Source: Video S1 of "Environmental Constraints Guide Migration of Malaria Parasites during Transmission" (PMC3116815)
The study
The authors film malaria sporozoites, the form a mosquito injects into the skin, in living mice and in micro-fabricated pillar arrays, and measure their movement patterns, speed and dispersal.

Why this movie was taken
It is part of the basic description of wild-type Plasmodium berghei (NK65) sporozoites in skin. The parasites express cytoplasmic GFP, shown here as bright signal on a grey background. Infected mosquitoes probed the ear pinna or the tail of anaesthetised NMRI mice for 1-3 min, then the skin was filmed by widefield or spinning disc fluorescence microscopy. Clips from the two sites appear to follow one another; an opening label reads "Parasite migration in the ear dermis", and the tail clip probably comes later. Coloured lines are manual ImageJ tracks of individual parasites added afterwards, not fluorescence. Imaging was at 0.2 or 1 Hz; which rate applies here is not stated. The related figure panels cover 275 s (ear) and 350 s (tail). No clock or scale bar is visible in the frames checked.

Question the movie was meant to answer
How do sporozoites move in the skin of the ear and of the tail, and does their movement differ between the two sites?

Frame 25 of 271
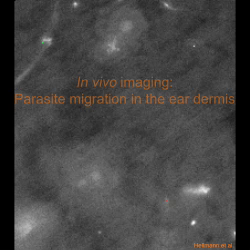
Plasmodium sporozoites, left in the ear dermis by a probing mosquito, must cross a mesh of collagen, cells, hair follicles and vessels to reach blood capillaries, which carry them to the liver. From other work, each is a slender, curved cell about 10-15 µm long that glides at roughly 1-3 µm/s (PMC4594146) without cilia or obvious shape change. Surface adhesins of the TRAP family, released from micronemes at the front, grip the surroundings while an actin-myosin motor beneath the membrane moves them rearward, driving the cell forward (PMC3406075). The experiment asks how far the path reflects this motor and how far the tissue, by comparing ear with tail skin.

The parasites are only starting to be followed here: three manual tracks are mere points, one on a short bright body beside a hair-like fibre, the other two on very faint signals, probably sporozoites out of focus. Cytoplasmic GFP cannot by itself identify every bright object. The compact spots may be sporozoites seen end-on or debris, and the thick elongated body could be clustered parasites or autofluorescence. The broad hazy patches are probably autofluorescent follicles or glands, obstacles the parasites may have to pass. A single frame cannot show who is moving; displacement will sort gliding parasites from stationary material.

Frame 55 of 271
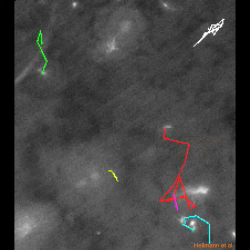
The sporozoites are now gliding, and neighbours in the same dermis take very different paths. One circled back repeatedly through a small triangular area beside the thick bright body, then left on a long run with sharp turns. Another entered from the edge and curled around a compact bright spot. A third shuttled along one narrow axis; it retraced the same strip so closely that its track soon stopped spreading, but a faint blur still turns up at different points beside it, so the cell probably kept moving. The parasite beside the hair-like fibre stayed put at first, then doubled back and moved past it, so attachment was reversible.

Not every mover is tracked: a blurred signal at the rim of the lower hazy patch shifted by more than a body length between two successive pictures before any track began there.

The motor probably supplies fairly steady thrust while fibres and cells deflect the curved body, and narrow gaps could force retracing. Sparse manual track points may exaggerate the corners, and the cells are mostly too blurred to tell turning from reversed polarity. The thick body and hazy patches did not move, which fits stationary material or non-motile parasites.

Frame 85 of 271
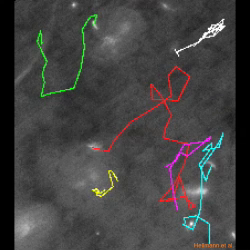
The sporozoites keep gliding, and long directed runs now alternate with tight local loops, so the same cell both explores and disperses. The parasite that had circled near the thick bright body made two loops through one crossing point, then ran almost straight to the edge of a hazy patch. The one circling the compact spot left it behind, passed the thick body and began shuttling along a slanted axis. The hair-side parasite made a long run, then bent back at the margin of another hazy patch, as expected if a follicle or gland blocks or guides it.

A newly followed parasite turned close to where an earlier one had turned, but the other way. A shared obstacle is possible, though depth is unknown.

The narrow-axis shuttler probably never paused: its faint, out-of-focus signal kept appearing on different sides and ends of the same narrow strip while its track merely drew over itself, and then it broke out past its starting point. Confinement therefore explains its small range better than a failing motor. One other track only creeps and wriggles beside the lower hazy patch, but its cell can hardly be seen, so weak adhesion, confinement and movement out of focus all remain possible there.

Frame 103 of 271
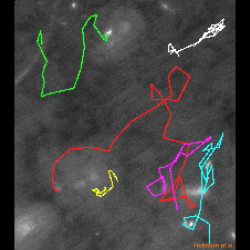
Tissue boundaries now appear to steer some sporozoites. The long-running parasite swept around the rim of the lower hazy patch in a smooth arc, then slowed and hooked slightly inward. A follicle or gland wall would guide a gliding cell this way, although the sporozoite's own curvature could also favour a steady turn.

The hair-side parasite weakens the idea that such a margin blocks passage: after bending back, it crossed into the upper patch's outline, then stayed nearly in place as a compact bright body. It may be confined, tilted end-on or passing above or below the structure; this view lacks the depth to tell.

Beside the thick body, a clearly crescent-shaped parasite glided to its end, turned back and retraced much of its route before slowing. The neighbouring faint parasite closed a new loop, and the narrow-axis shuttler's track added only a small one. The hair-side cell, in focus and nearly still while others advance, shows that slow and fast movement coexist within the same tissue. The local wriggler's track hardly grew either, but its cell is too faint to call that a pause.

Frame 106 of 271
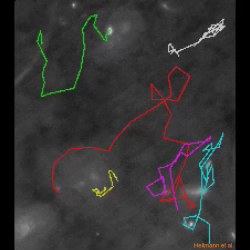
The sporozoite inside the upper hazy patch is still motile: its bright body swings from slanted to more upright and creeps a short way back from its last turn, so it is not simply stuck there. This favours a live cell turning in a tight space or tilting in depth, though the view cannot separate the two.

The other tracks do not visibly lengthen over this short interval. The whole picture, drawn tracks included, dims together, so this is probably an edited fade at the end of the ear clip rather than loss of GFP or parasite death.

The completed ear tracks show parasites in one patch of dermis dispersing very unequally. Some combine loops with long runs, others retrace narrow routes, and one barely leaves its starting area. Such winding paths probably combine continued gliding with repeated deflection by tissue, but that needs the comparison with tail skin.

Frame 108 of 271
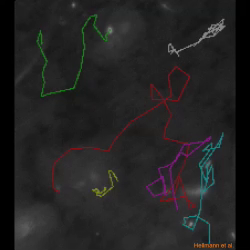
The sporozoites show no further movement over this very short interval: no track lengthens, and the parasite inside the upper hazy patch holds its position. This does not mean that gliding has stopped. The parasites, tissue and drawn tracks keep dimming together, which strengthens the reading of an edited fade; bleaching of GFP or loss of it from dying parasites would leave the tracks bright.

The ear record therefore ends with parasites probably still alive at different stages of their search: one at the rim of the lower hazy patch, one within the upper patch's outline, and one still beside the thick body after shuttling. None can be seen entering a blood vessel, and vessels are not labelled here, so these paths show exploration of the dermis rather than successful exit from it.

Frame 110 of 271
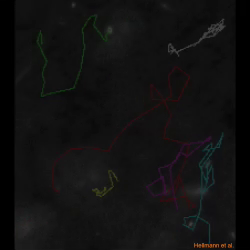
The sporozoites show no new movement: every track keeps its shape, and the parasite within the upper hazy patch stays at its last position as cells, tissue and tracks fade further together. The interval is too short and too dim to say whether any parasite is pausing, so this adds nothing about the motor or adhesion.

The finished paths do show that distance travelled and ground gained are separate outcomes for these cells. The shuttler beside the thick body covered a long path but ended close to ground it had already crossed, whereas the parasite at the lower patch's rim turned its gliding into real displacement. Retracing probably reflects local confinement, and could help a parasite search one small region thoroughly for a capillary, but no vessel is marked to test that. Whether looser or tighter surroundings shift this balance is what the tail skin should reveal.

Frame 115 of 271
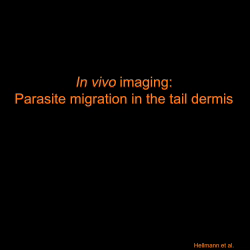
No sporozoites are in view now: the ear record has ended and a title announces parasite migration in the tail dermis. This confirms that the dimming of the ear clip was an edited fade, so it says nothing about parasite survival or GFP.

The tail clip will show a different set of parasites in different skin, so no individual carries over from the ear. The same gliding machinery now meets another tissue, which probably differs in how its collagen, follicles and vessels are packed. If the surroundings shape the path, tail parasites should loop, retrace and spread in different proportions from the ear parasites while still gliding at similar speed. If the curved cell and its motor set the path, the two sites should look alike. A few tracked cells per site, filmed perhaps at different rates and depths, can suggest an answer but not settle it.

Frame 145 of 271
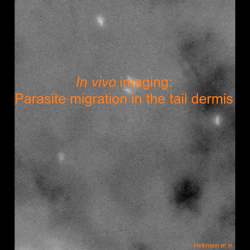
Sporozoites in the tail dermis now come into view, scattered singly or in small groups through the tissue, and their tracks are only starting. A manual track point sits on a faint signal away from the main dark area. The uppermost bright body, and the bright slender body among the dark patches, have no track point yet. The central signal could be two neighbouring parasites or one bent cell, since the title partly covers it and any point there. Another point lies within a dark patch where no parasite is evident, so its cell may be dim or out of focus.

The tail tissue looks different from the ear field: broad dark areas replace the bright hazy patches. NMRI mice are albino, so melanin is unlikely; blood absorbing light, or follicles with little autofluorescence, could explain them. If they are solid structures, parasites should bend along their edges, but gliding is not yet demonstrated here.

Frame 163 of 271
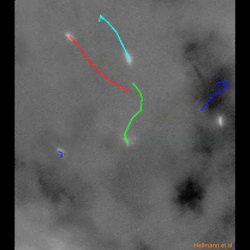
Sporozoites in the tail dermis are gliding, and three of them gain ground in long, open paths, with none of the looping seen in the ear so far. The central signal was two neighbouring parasites, which separate in nearly opposite directions, so no shared cue or tissue drift is carrying them. One makes a gently curved run. The other bends one way and then the other, turning again as its GFP dims, probably as it leaves focus. A curved cell turning by its own shape should keep bending the same way, so tissue deflection or rolling of the cell seems likely. The uppermost parasite advances briefly, turns sharply, then makes a long run.

The parasite in the dark patch shows briefly as a small bright spot where its track hooks, then is lost as the track crosses toward the margin; it turned inside the outline, which weakens my idea of a solid obstacle. The faint parasite only creeps locally. The untracked slender body slides slowly with the whole tissue, by about a quarter of a body length so far, so it is not migrating.

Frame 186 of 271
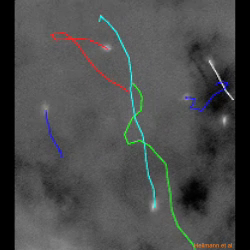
Sporozoites in the tail dermis are spreading widely, but tail paths now include loops too. The uppermost parasite holds an almost straight, steady run through the area where its neighbour had zigzagged. Similar tissue in projection therefore gave different paths, perhaps because the cells lay at different depths or met fibres at different angles. That zigzagging parasite, very faint and probably out of focus, turned sharply, ran past the star-shaped dark patch and left the field. The third long runner made a tight hairpin and crossed its own path without an obvious stop, so it turned by bending round rather than reversing its motor.

The faint creeper switched abruptly to a directed run, so its earlier stay was a reversible pause. The dark-patch parasite became visible at the margin, zigzagged and then stalled. A newly tracked parasite entered and rapidly crossed the same patch's outline, further weakening the idea of a solid barrier, although it may have passed above or below. The untracked slender body still only shifts with the tissue.

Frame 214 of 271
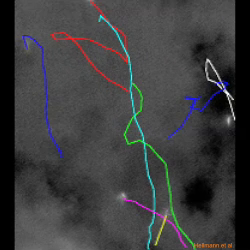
Sporozoites in the tail dermis keep crossing the field quickly, mixing long runs with tight turns. The uppermost parasite blurred and left after its long run. The hairpin-turning parasite bent sharply on reaching that cell's old path, paused, then followed it closely in the opposite direction and left too. The tissue has meanwhile slid sideways by most of a body length under the fixed tracks; allowing for that, the two routes still lie within about half a body length over much of the shared stretch. A shared gap between fibres could explain this, but so could chance overlap at different depths.

The former creeper ran almost straight, then hooked back while dimming. The parasite crossing the dark patch looped over its own path and left. The one stalled at the patch margin suddenly made a directed run, though its cell is hardly visible now; its stall, like the creeper's, was therefore reversible, so lasting loss of motility is unlikely.

Two newly tracked parasites enter near where earlier ones left, and could be the same cells returning. Untracked, blurred signals also move near the former creeper's route, probably parasites out of focus. The untracked slender body again shifts only with the dark patches.

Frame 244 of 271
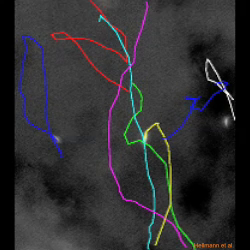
Sporozoites in the tail dermis now show both ways of using the same gliding: one turns it into net distance, another returns to old ground. The parasite that had just run inward turned sharply, then made a long, only gently bent run to the field edge, very blurred for most of it and so probably out of the focal plane.

The former creeper hooked back slowly, then sped up and brightened into focus, closing a wide loop onto its own earlier path. Directed runs in the tail therefore do not guarantee dispersal. Below it, an untracked blurred signal appears at changing positions and ends among the dark patches, probably one or more parasites out of focus that the tracks leave out.

The third mover briefly followed an earlier parasite's route in the opposite direction, within about half a body length even after allowing for tissue drift, then left it where that cell's route bends. This weakly supports shared gaps between fibres, since depth is unknown. It slowed and brightened, showed a crescent shape and curled round, a turn its curvature or an obstacle could produce.

The patch-margin parasite's track soon stopped growing with no visible cell, so its motility is unresolved.

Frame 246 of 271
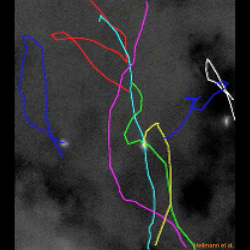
Both visible tracked sporozoites keep gliding, each advancing only about a body length. The former creeper crosses its own earlier path and heads away on the other side, its body swinging from oblique to nearly in line with the new direction. Returning to old ground therefore did not make it retrace that route. Sporozoites gliding on glass are known to shed surface protein in trails, but nothing here suggests that this cell follows one. A different depth or a newly met gap between fibres could explain the departure.

The third mover completes its curl and now moves back in roughly the direction it came from, passing through the point where two earlier parasites' paths cross. Bending round in this way needs no motor reversal. Whether it will follow one of those paths is not yet clear, so the shared-gap idea is neither strengthened nor weakened. The untracked slender body stays in place.

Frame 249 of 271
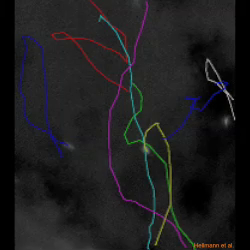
The two visible tracked sporozoites take one more short gliding step as the tail clip starts to fade. The former creeper moves about a body length further from its earlier loop, with its slender body aligned along the new heading, so the departure is holding. The third mover goes only a little way past the crossing point, between two earlier parasites' paths and very close to one of them. So short a step cannot show shared guidance through a gap between fibres.

A faint, blurred signal appears at the tissue edge, close to where the long runner left. It could be that cell turning back or another parasite out of focus, but with no track its identity is open.

Tracks, cells and tissue dim together as in the ear clip, so the dimming is probably an edited ending. Each picture is shown about twice, so the cells' standing still between steps is not arrested motility, and the dimming is not GFP loss.

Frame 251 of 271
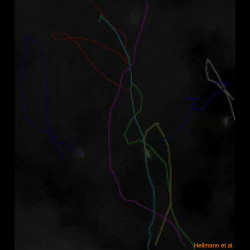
The sporozoites are still gliding as the picture fades: both tracked cells take another step in the darkening image. The former creeper makes the larger advance, roughly a body length almost straight away from its loop, so it is now turning its thrust into new ground.

The third mover goes less far and, as drawn, slants away from the earlier path it had been hugging. The tissue has slid beneath that older track by about a third of a body length since it was made, which is more than the gap that opens here, so this step says nothing for or against a shared gap between fibres.

The faint signal at the tissue edge has shifted inward by about a body length while the untracked slender body stays put. Tissue drift cannot explain this, so it is probably a motile, out-of-focus parasite, though whether it is the long runner returning remains unknown.

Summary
Malaria sporozoites left in skin by a mosquito must find a blood vessel. From other work, they glide by gripping the surroundings with surface adhesins that an actin-myosin motor moves rearward (PMC3406075). In the ear (frames 25-106), six tracked parasites spread very unequally. One looped near its start, then ran to the rim of a hazy patch, probably a follicle or gland, and followed it in an arc (frames 55-103). Two shuttled along narrow axes, one closed loops, one barely visible cell crept locally, and one stayed beside a hair-like fibre before making a long run. In the tail (frames 145-251), two neighbours separated in opposite directions, and several parasites made long, open runs, some leaving the field by frame 214. Others made hairpins or loops, and one former creeper circled back to its old path before departing again (frames 244-251). Blurred, untracked signals also moved at both sites, so the tracks are a sample. Continued gliding, interrupted by pauses and probably deflected by tissue, could explain both patterns. Real time is unknown, and no vessel entry was visible.

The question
The movie answers partly. Sporozoites at both sites glide, turn and loop, but the balance differs. Over eight successive pictures, the four ear parasites that can be measured typically end about 0.4-0.6 of their path length from where they began; six of eight tail parasites reach 0.8 or more, and the two near the dark patch do not. Over whole tracks the overlap is large: net distance is 0.1-0.3 of path length in the ear and 0.1-0.9 in the tail, where loopers return to old ground. The contrast is fairly clear for these cells, but it rests on one clip per site, hand-placed points and an unknown imaging interval, and two tail tracks may be returning cells. Moving cells advance about one body length per picture at both sites, which at the 1-3 µm/s known from other work (PMC4594146) fits 0.2 Hz better than 1 Hz, but this cannot rank their speeds. Denser ear obstacles could explain the difference. So could nearby vessels or a later time after the bite, both of which make sporozoite paths more confined in mouse ear (PMC4594146). The movie does not test these.

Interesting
1. Tail parasites sometimes follow an earlier cell's route in the opposite direction (frames 214 and 244), then may leave it. Once tissue drift is allowed for, the routes agree only to about half a body length. This could mean shared gaps between fibres or, less likely, shed adhesin trails, or simply chance. Confidence is low because depth is unknown. Three-dimensional imaging with collagen second-harmonic signal, compared with randomised tracks, would test it.

2. Creeping or stalled parasites can abruptly start long runs (frames 163-214). The switch is fairly certain for the former creeper and less so for the barely visible patch-margin cell. In mouse ear, sporozoites alternate between high- and low-motility modes, the low one often on or around vessels (PMC10205706). Here adhesion release, escape from confinement or leaving a vessel are all possible. Labelled vessels and adhesin mutants could separate these.

3. Ear parasites shuttle repeatedly along narrow axes (frames 55-106). One kept moving even while its track seemed to stall, because it drew over its own route. Whether the cells turn tightly or reverse gliding direction is unclear. Marking the front end and filming at higher resolution would show which. Pillar arrays with narrow channels could test whether confinement alone produces shuttling.

